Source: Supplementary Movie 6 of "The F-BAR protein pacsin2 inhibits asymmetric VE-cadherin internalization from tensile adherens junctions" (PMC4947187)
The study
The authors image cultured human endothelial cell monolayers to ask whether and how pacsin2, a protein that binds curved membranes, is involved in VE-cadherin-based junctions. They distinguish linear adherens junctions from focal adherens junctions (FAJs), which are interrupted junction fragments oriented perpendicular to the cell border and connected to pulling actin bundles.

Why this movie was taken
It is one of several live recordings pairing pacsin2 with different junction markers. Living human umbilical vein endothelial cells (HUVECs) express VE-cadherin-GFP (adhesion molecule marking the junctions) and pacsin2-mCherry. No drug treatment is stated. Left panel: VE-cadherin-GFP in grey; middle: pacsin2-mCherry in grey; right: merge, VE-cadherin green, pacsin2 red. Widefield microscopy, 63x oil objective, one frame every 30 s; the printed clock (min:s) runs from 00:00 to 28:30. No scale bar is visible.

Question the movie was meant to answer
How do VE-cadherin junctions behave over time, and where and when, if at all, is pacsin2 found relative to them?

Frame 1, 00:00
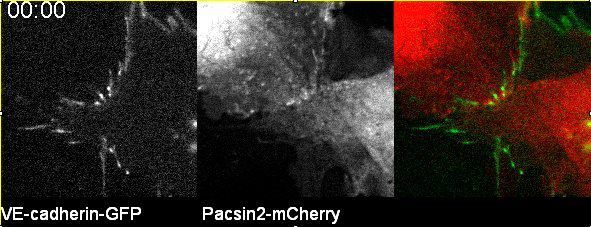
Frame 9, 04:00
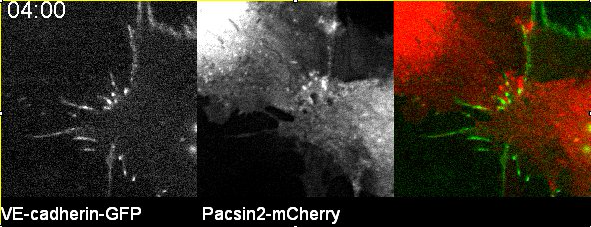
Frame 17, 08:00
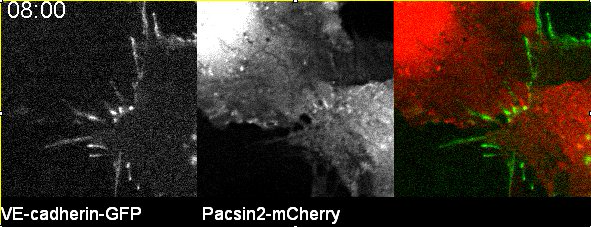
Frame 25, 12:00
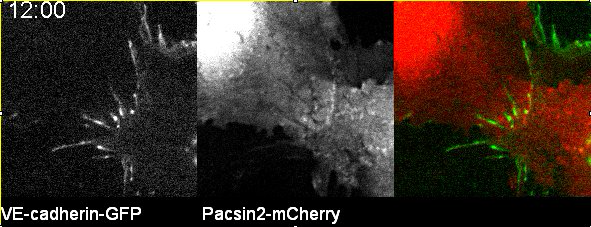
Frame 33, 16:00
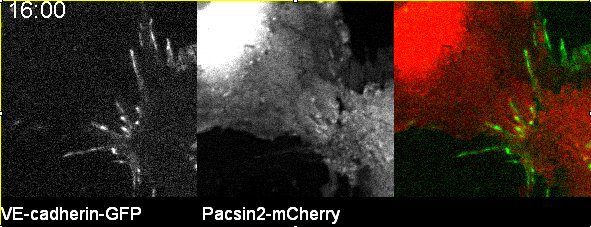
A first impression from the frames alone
Straight pacsin2 streak much longer than its VE-cadherin fragment lasts under a minute. From 05:00 pacsin2 forms fine streaks fanning from the fragments into the upper cell. At 05:30 one runs far beyond the fragment, with no matching VE-cadherin along its outer part, and it is gone by 06:00. Its straightness and radial direction suggest a membrane tubule or fold drawn out along the pulling axis that then collapses or is cut. Because the long part lacks VE-cadherin, it may be a membrane carrier or fold distinct from the adhesion itself.

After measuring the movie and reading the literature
A pacsin2 thread shoots inward, then vanishes
Once, in one endothelial cell, a thin straight thread of the membrane-bending protein pacsin2 lengthened inward from a pulled cell-cell junction within 30 seconds, with no detectable junction protein along its outer part, and was almost entirely gone in the next frame.

This is one event in one cell, and it did not clearly repeat in any of five other movies. Nothing in the recording marks membrane, so calling the thread a tubule is inference.

What is seen: the upper-left endothelial cell is pulled on through a cluster of focal VE-cadherin fragments. At 05:00 a straight pacsin2 line appears on its side of the cluster; at 05:30 it is about 50 px long; at 06:00 it is gone apart from a possible faint patch. Its outer half stands 49 grey levels above its flanks, whereas 12,800 random, overlapping lines from the same area reached at most 28. VE-cadherin-GFP along that part equals background (19.2 versus 21.2 +/- 1.5), and the base sits between two fragments. The upper cell's own GFP level is unknown, and unlabelled VE-cadherin would not show. A whole-movie line detector also gave three stronger hits, which I judged to be cell edge or tip cluster.

The first reader proposed a tubule or fold drawn out along the pulling axis. The tubule is plausible; the drawing-out is not supported. The outer end moved more than 20 px inward in one 30 s interval, while nearby fragments moved about 1.2 px per frame the other way. Something inside the cell may have pulled the tip, or pacsin2 may have spread along membrane already there. The movie cannot separate these, nor retraction from cutting, uncoating or loss of focus. A membrane ridge also remains possible.

In Movies 5, 7 and 11 pacsin2 streaks lie on or beside junction fragments and last minutes. Sampling every second frame of two of them could miss a one-frame streak. The curvature-blind R50D mutant showed none, but only 5 of 70 frames were viewed.

The source paper reports F-BAR-dependent pacsin2 at trailing ends and, by STED, around invaginating junction ends; I did not find this thread in the passages and five figures opened. A 2021 follow-up describes a tubular PACSIN2/EHD4/MICAL-L1 compartment at this site; I did not see its movies. Pacsin/EHD tubules also grow from cilia. What may be left as new is only the speed and the lack of detectable cargo, in one case.

A decisive test would image pacsin2, EHD4, a membrane dye and microtubules at 1-2 s intervals, with nocodazole. A growing tubule predicts dye extending with pacsin2; coat spreading predicts dye there beforehand; motor pulling predicts loss with nocodazole.

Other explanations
1. Coat spreading on, and leaving, a pre-existing tubule or fold (15-20%). For: fast on-off; dark lines lie near the track before and after (frames 9-10, 13). Against: the dark line is a few px off and curved, so not shown to be the same track; it could be a mitochondrion or bundle.
2. Membrane ridge or out-of-focus fold holding more cytosolic pacsin2 (10%). For: bright pool, ruffles, no volume marker. Against: about 3 px wide, straight, contrast 49.
3. Retraction fibre or finger of the neighbouring cell, which also carries pacsin2-mCherry (5%). Against: no VE-cadherin-GFP along it; tip advances inward.
4. Moving or aligned vesicles (5%). For: 30 s sampling, uneven intensity along the line. Against: a line within one exposure; exposure time not known to me.
5. Pacsin2 along an actin bundle or microtubule without membrane (2%). Not testable here.
6. Noise, splice or display artefact: unlikely. Two frames on one track, steady frame differences, above the maximum of 12,800 null lines.

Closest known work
Nearest: PMC8110786 (opened by keyword passages; its figures and movies not seen): in HUVEC, PACSIN2, EHD4 and MICAL-L1 form a plasma-membrane-bound, recycling-endosome-like tubular structure at the rear of asymmetric junctions. Same site, protein and tubular form. Left as new: 1 event of fast extension (about 30 s) beyond detectable VE-cadherin-GFP, then loss; its movies could already show this.
PMC6347608 (opened by passages): PACSIN/EHD tubules of 1-5 um grow from ciliary membranes on microtubule-dependent paths, with live imaging and CLEM. Same behaviour, different membrane.
PMC4947187 (source, opened by passages): pacsin2 decorates invaginating FAJ ends, F-BAR dependent.
PMC3517540, PMC9282494, PMC4214196, PMC7948492 (search abstracts only): pacsin tubulation in vitro, caveolae, MICAL-L1 tubular recycling endosomes.

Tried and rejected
A first line detector ranked cell edges and blobs equally, so it was replaced by a weakest-third version; one run returned nothing. Even the replacement put three hits (frames 56, 45, 46) above frame 12, two of them above frame 11. A dark, uncoated tubule left on the same track: not shown, the dark line in frame 13 is off-track and curved. Movie 5's left streak (frames 74-86) looked longer than its alpha-catenin fragment, but faint alpha-catenin continues along it and it lasts minutes. Movie 11's alpha-catenin-poor hits (frames 35-39) lie beside an alpha-catenin fragment and last over 5 min. Micrometre scaling was dropped because movies are scaled differently.

